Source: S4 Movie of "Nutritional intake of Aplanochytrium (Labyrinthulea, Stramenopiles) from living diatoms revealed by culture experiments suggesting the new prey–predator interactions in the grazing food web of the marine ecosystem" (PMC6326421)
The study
The authors grow labyrinthuleans (marine heterotrophic protists that make thread-like ectoplasmic nets), including Aplanochytrium, alone or together with diatoms, and follow the cells by microscopy and cell counts to ask where they get their nutrients.

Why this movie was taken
It is part of the basic description of the Aplanochytrium life history, here its asexual reproductive stage. The strain is Aplanochytrium sp. SEK 717. The paper presents it with its two-membered cultures with the diatom Skeletonema (NIES 324) in f/2 medium, though the movie caption does not state the culture. The paper calls the cell followed an immature sporangium at the start; no label in the frames marks it. Vegetative cells are given as 5-10 µm across. Single-panel colour transmitted-light (differential interference contrast) time-lapse, with no stain or fluorescent marker. 40 frames cover 1 h 57 min, so about 3 min apart if evenly spaced; no clock is printed. Scale bar 10 µm.

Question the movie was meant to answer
What happens to the sporangium over this period, in what way and how quickly?

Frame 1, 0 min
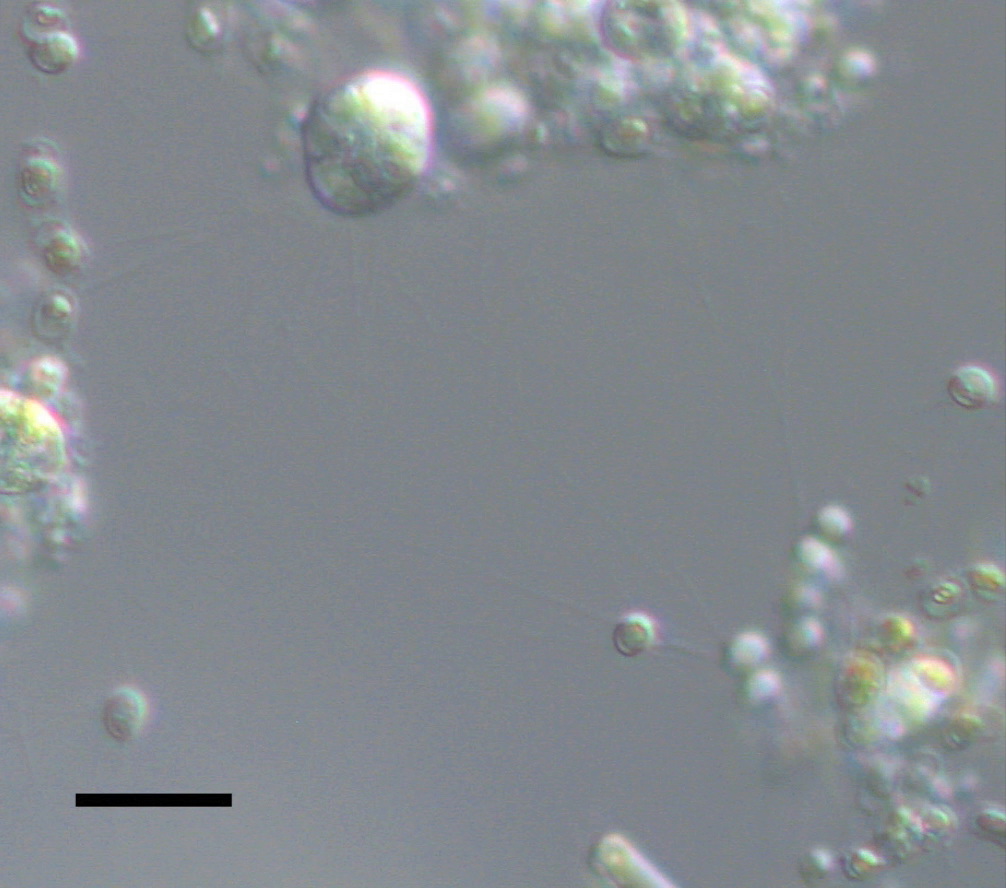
Aplanochytrium is a single-celled labyrinthulean that feeds by absorption. From work on its relatives, each cell extends a wall-less ectoplasmic net from bothrosomes at its surface, and this net attaches the cell, carries secreted enzymes and supports gliding. In asexual reproduction a vegetative cell enlarges, its nucleus divides repeatedly, and the cytoplasm is partitioned into spores inside the parent wall. The genus is named for aplanospores, which lack flagella and crawl away on threads. The movie asks whether and how fast this sporangium makes and releases its spores.

The likeliest sporangium is the rounded cell about 8-9 µm across at the edge of the upper cell cluster, although another large cell at the left margin could also qualify. Its outline is smooth and unbroken, so it has not yet opened. Its contents are coarse and lumpy, but I cannot resolve separate spores; the lumps could be early cleavage, lipid droplets or vacuoles. Small cells of about 2.5-3 µm lie scattered around, probably spores or young cells from earlier releases. Faint threads extend from some of them, consistent with ectoplasmic nets already on the substrate. The golden-brown bodies at lower right are probably diatoms or their remains, which would fit co-culture with Skeletonema. The open ground beside the sporangium holds no cells yet.

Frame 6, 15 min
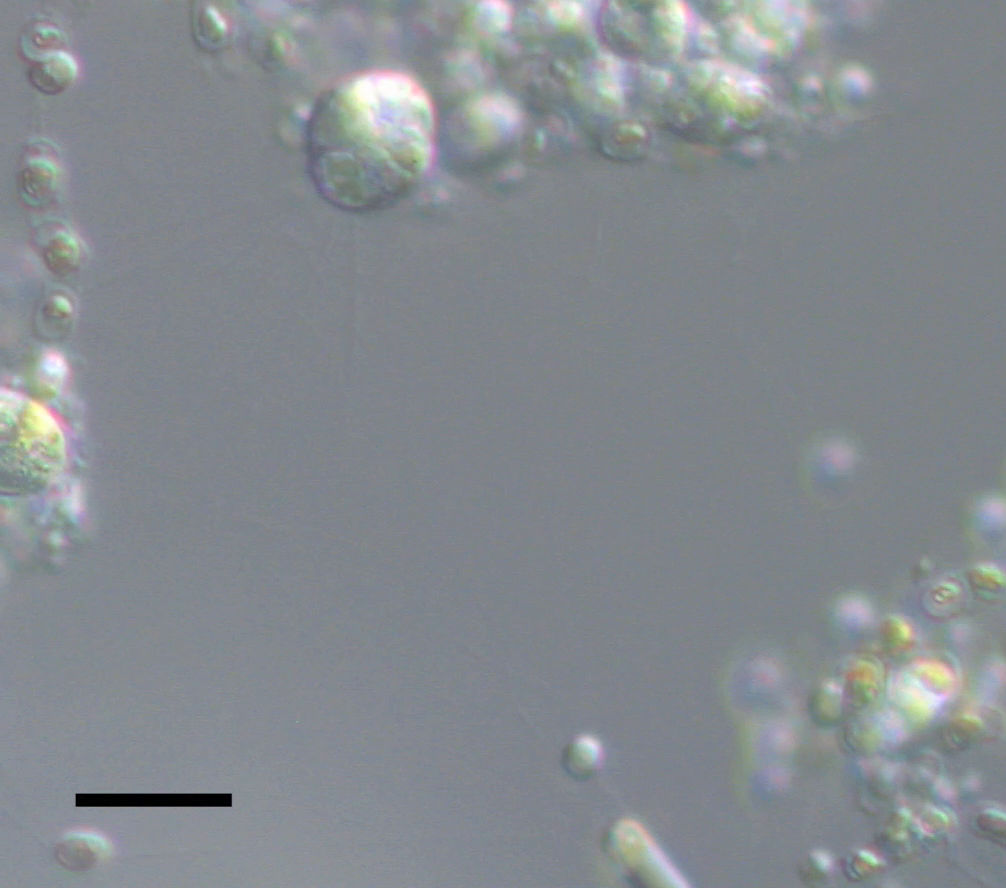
The sporangium is probably partitioning its cytoplasm into spores while its wall stays closed. Its size is essentially unchanged and its outline unbroken, but its coarse contents now look more like rounded units with clearer boundaries. The clearest, at the end facing open ground, is about 3 µm across, close to the size of the free small cells. This favours cleavage over lipid droplets or vacuoles, though a slight focus shift could sharpen the boundaries and no nuclei are visible.

The free cells are motile. One near the left margin travels about 9 µm, roughly 0.6 µm/min, and another at the right about 8 µm. A third covers about 8 µm in the last 3 min along a faint thread that already ran ahead of it to the tip of the rod-shaped body, and the thread left between them is shorter by 15 min. That fits gliding on ectoplasmic net toward an attachment point. The cells beside the golden-brown bodies spread and blur while those bodies stay sharp, so they are moving out of the focal plane. The row of cells along the left margin hardly moves, arguing against bulk flow.

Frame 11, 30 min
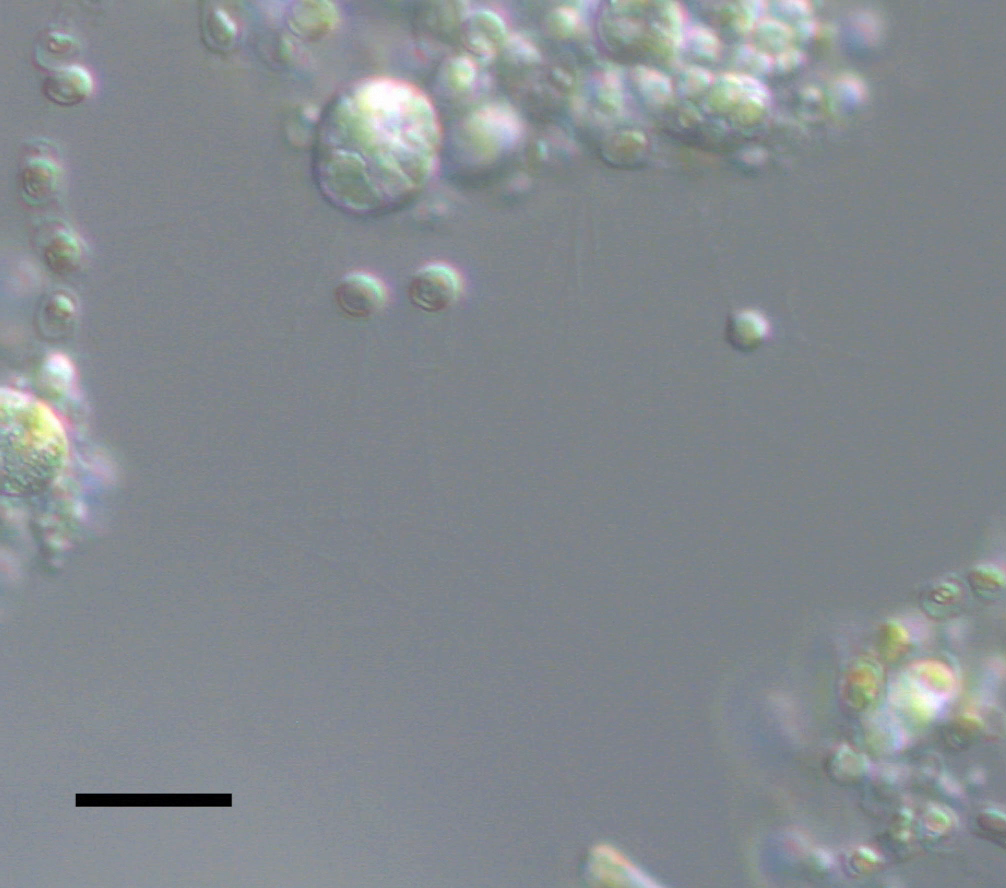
The sporangium is still closed and is probably continuing cleavage: it stays about 8-9 µm across with an unbroken outline, and its lower contents now show angular, close-fitting units. Packed spore precursors would look like this, and the pattern weakens the lipid-droplet alternative.

The two 3 µm cells now on the open ground are probably not its offspring. They come from the cluster beside it, pass along its edge one behind the other, then move away at roughly 1-1.5 µm/min. Faint threads run from the cluster in the same direction, so these cells are likely gliding on ectoplasmic net. In related labyrinthuleans such gliding is thought to involve actin and calcium, which this movie cannot test.

Another cell comes into focus while moving about 10 µm toward the cluster, and such opposed paths argue against flow. A fourth reaches the rod-shaped body, probably a diatom, and leaves the field beside it; the rod also shifts slightly, but whether the cell pulls it is unclear.

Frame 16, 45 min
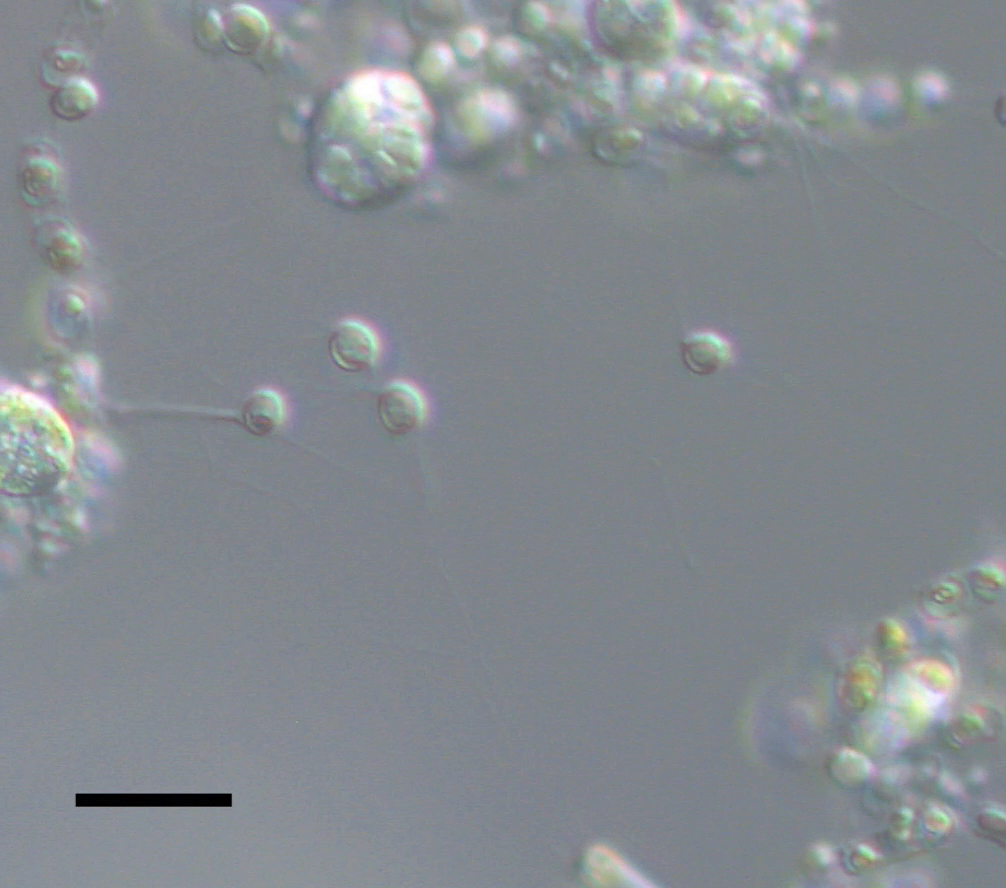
The sporangium is still closed and probably still dividing its contents: its size and outline hold, while unit boundaries now appear along the side next to its neighbour, where the contents looked vague at 30 min. The large angular unit at its lower end shows only a notch. Spread of boundaries across the cell fits continuing cleavage, although a focus shift could contribute.

The third cell on the open ground is not a released spore. It emerges from the cluster behind the sporangium, passes along its edge, and moves on at about 2.1 and then 2.6 µm/min.

The ectoplasmic net probably guides these cells. One slows to about 0.3 µm/min, a thread appears between it and the left-hand cluster, and it then heads along that thread at about 1.5 µm/min. The visible thread shortens from about 13 to 8 µm, so the cell may glide along it or be drawn in as it contracts. Its neighbour also moves in stops and starts, with a thread running ahead of it, further evidence against drift.

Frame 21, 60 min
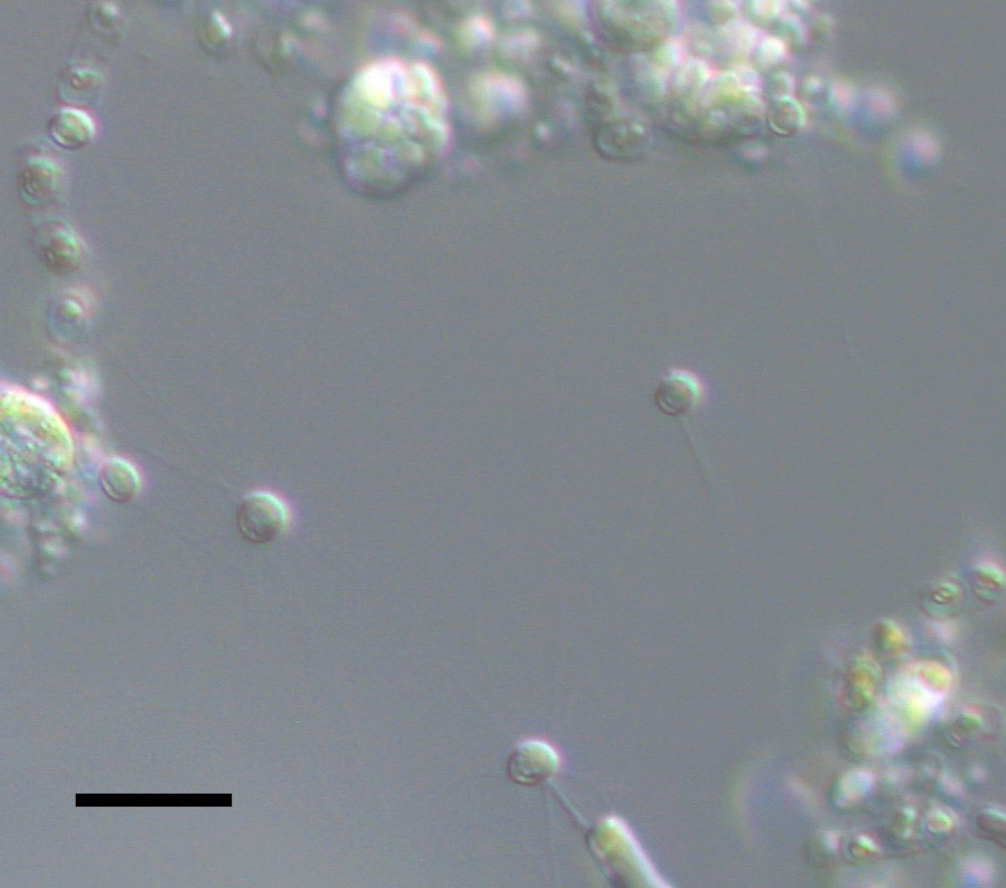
The sporangium is still closed and probably still cleaving. Its long axis stays about 9 µm while its cytoplasm resolves into a mosaic of tightly fitting units, which look smaller and more numerous by 60 min, about 2 µm across against 3 µm earlier. Focus may explain part of the latest change.

The ectoplasmic net now links one free cell to the rod-shaped, probable diatom. After leaving its neighbours, the cell slows from about 2.2 to 1.1 µm/min, then recovers to about 2.3 µm/min along a thread reaching the rod's tip. The thread between them shortens from about 19 µm at 54 min to 6 µm. Gliding or thread contraction could do this. The rod's tip moves 1-2 µm toward the cell, a hint of traction, but mostly before the thread is short.

Another cell reaches the left-hand cluster, while the one over the right of the open ground nearly stalls and then shows a thread.

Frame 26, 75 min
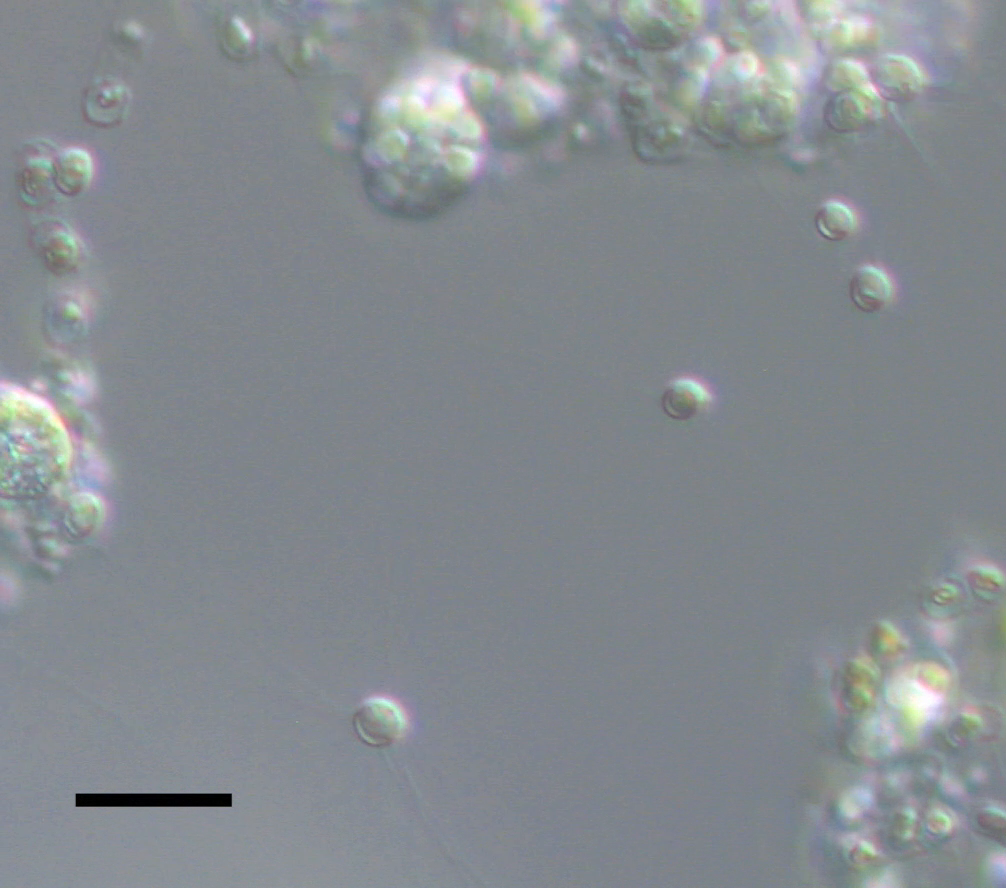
The sporangium is still closed and probably well into cleavage. Several units about 2 µm across now look distinct and rounded rather than close-fitting, though its lower end is blurred, so focus may contribute. No cell leaves it. A small cell from the cluster has instead slipped into the gap between the sporangium and its neighbour since 72 min. The sporangium and nearby cluster shift about 2 µm together while the left-hand row and golden-brown bodies stay put, so tension in the shared net, not stage drift, is a likely cause.

The two new cells on the open ground emerge one behind the other about 25 µm from the sporangium, so they are not its spores.

The ectoplasmic net probably tows the rod. The free cell touches its tip and moves past by 66 min; the rod then leaves the field in the same direction. If it is Skeletonema, which does not glide, traction is favoured, strengthening the earlier hint.

Gliding is also reversible: one cell advances about 3 µm, then backtracks. Another, with threads fanning around it, nearly stalls before speeding up to about 1.6 µm/min.

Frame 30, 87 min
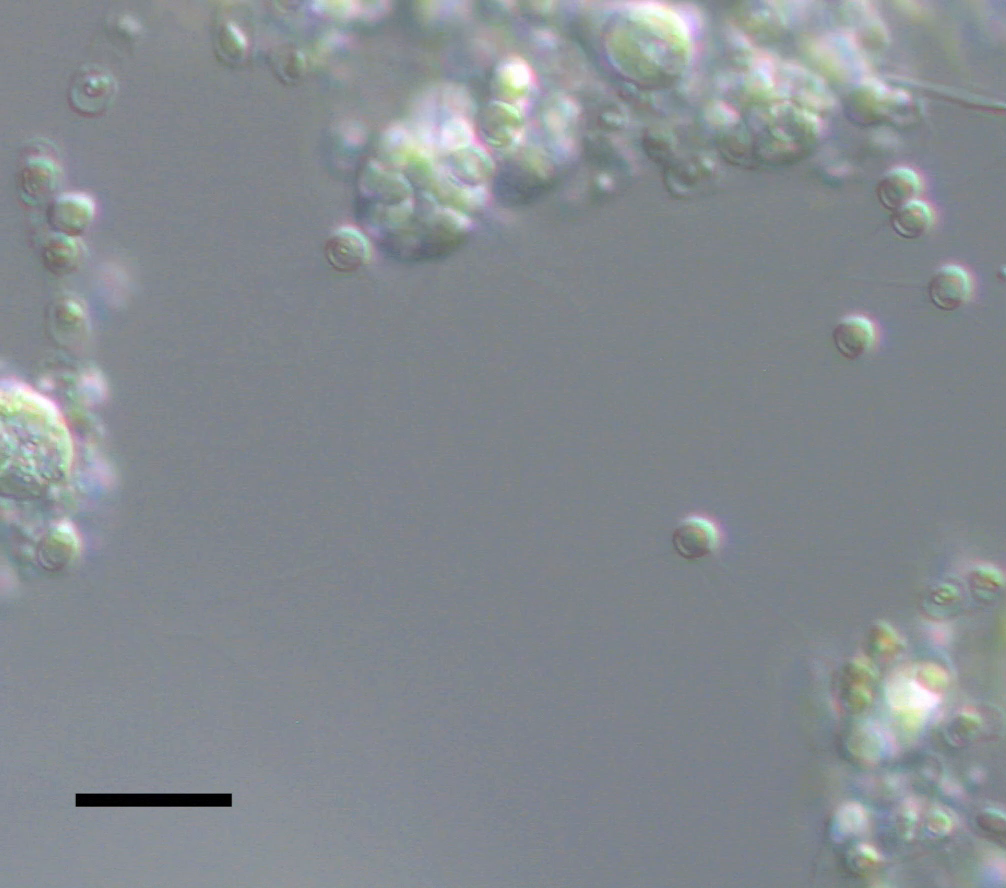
The sporangium is still closed, and a free cell from the cluster is probably gliding across it. A cell lies in the gap beside its neighbour at 75 min and on its shoulder at 78 min; a 3 µm cell is sharply in focus over its lower half at 81 min, at its edge by 84 min and about 1.5 µm farther out at 87 min. If these are one cell, its roughly 1.3-2.2 µm/min matches the free gliders, so it is unlikely to be a first spore. More cells queue behind by 87 min: one lies over the sporangium's upper side and others follow from the cluster. The sporangium shows no tear or collapse and stays about 8 by 9 µm, while its contents look like well-separated, rounded units, as expected of advancing cleavage.

The ectoplasmic net probably keeps pulling on the cluster: sporangium and neighbour shift another 3 µm toward open ground while the golden-brown bodies stay put, and a faint thread now extends that way from the sporangium's edge.

Free cells still steer independently. One accelerates to about 2 µm/min, slows, then backtracks about 2 µm. Two others meet and separate, so contact does not bind them permanently.

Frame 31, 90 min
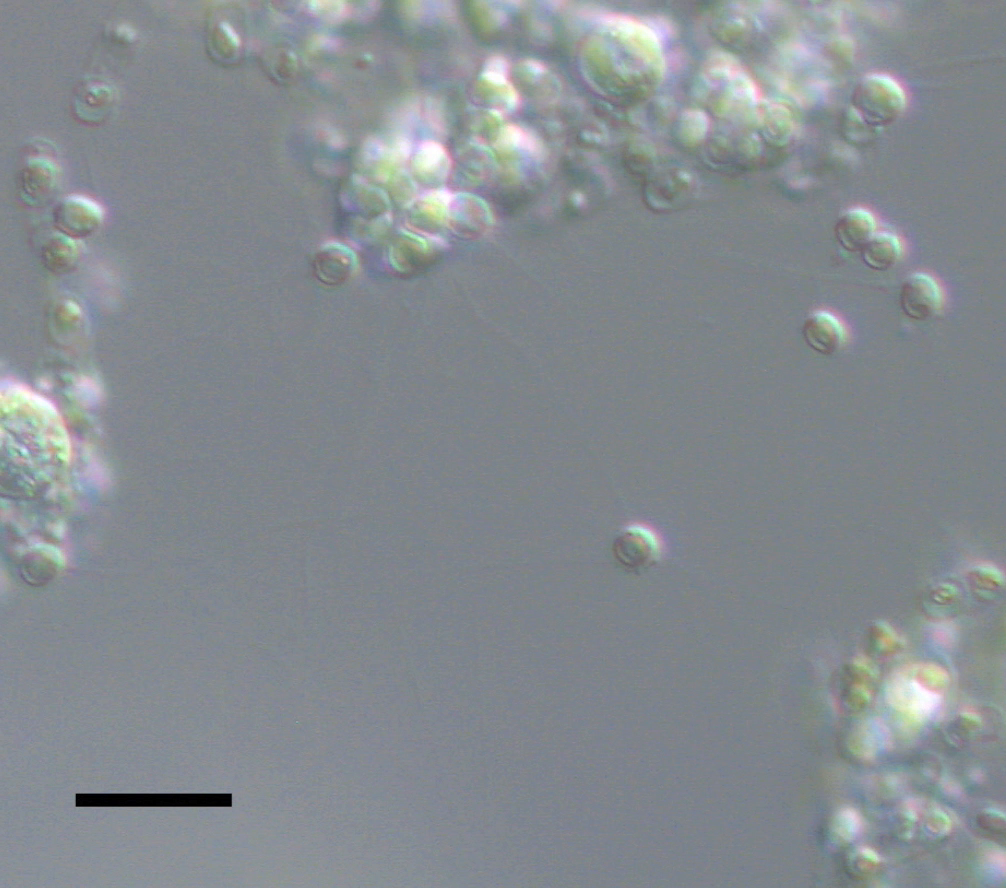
A file of free cells is now probably crossing the sporangium from the cluster, which only makes it look as if it is opening. Three sharply focused cells of about 2.5-3 µm lie over its lower and outer sides and hide its edge, and at least two or three more follow in line from between the sporangium and its neighbour. The line continues the queue at 87 min and takes the route that cells used before cleavage was advanced. Some of the cells could still be spores, but no tear is visible, the uncovered far side keeps its contour, and units remain packed inside.

The cell at the sporangium's edge since 84 min keeps nearly the same distance from it as both shift about 1.5 µm, so it may be tethered.

Faint threads now fan from this side onto open ground, probably ectoplasmic net that the arriving cells could follow. The upper cluster shifts too, while the golden-brown bodies stay put, consistent with continued net tension. The lone free cell moves at about 1.3 µm/min.

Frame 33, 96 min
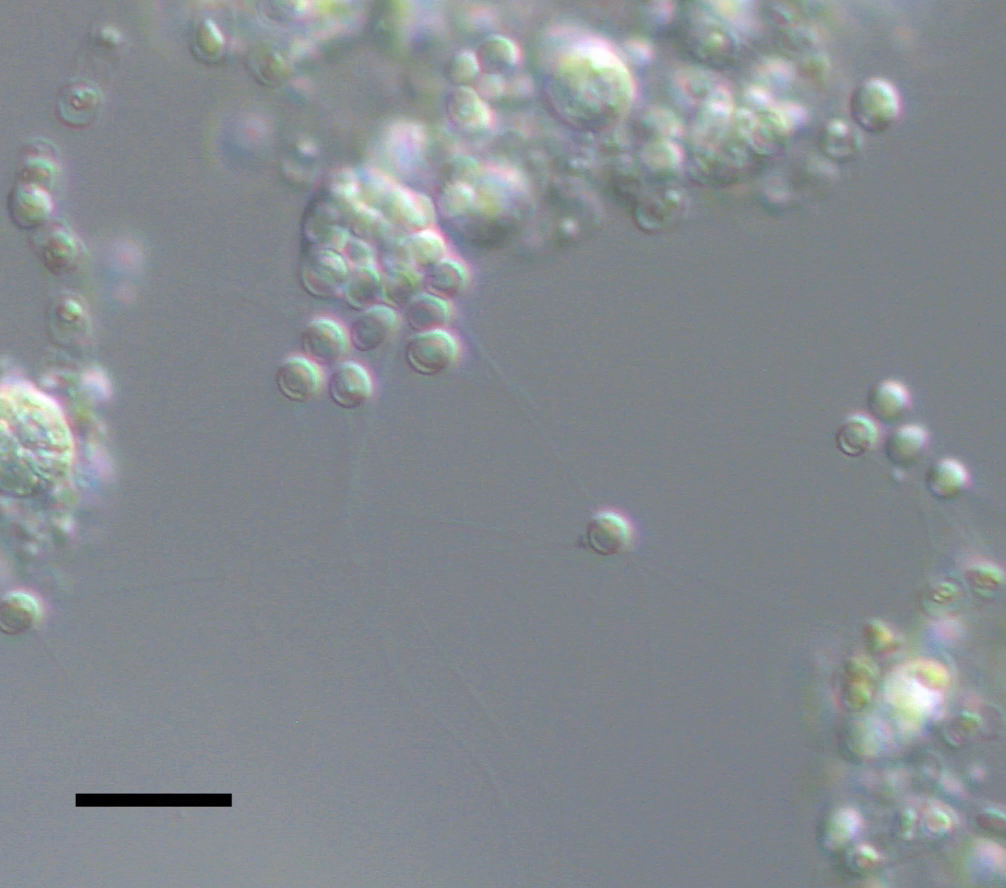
The sporangium stays full while free cells gather on the open ground beside it. At 93 min its rounded lower contour is visible again between the cells, and at 96 min it measures about 9 by 9 µm, no smaller than at the start. About four cells of 2.5-3 µm lie clearly outside by 93 min and six or seven by 96 min, with others along its lower edge, while more still queue between sporangium and cluster. Most are therefore probably cluster cells that pass over or around it; release of a few spores cannot be excluded, but no opening is seen.

The cells probably glide on ectoplasmic net or are pulled by it, since threads run ahead of them; the front advances roughly 1.3 µm/min as the cluster also shifts. One thread reaches toward the lone free cell, which stalls, then moves about 2 µm toward the sporangium. The four free cells farther off move as a group toward the golden-brown bodies at about 2.5-3 µm/min.

The large left-margin cell shows a clear furrow across its contents from 93 min, probably cleavage in a second sporangium.

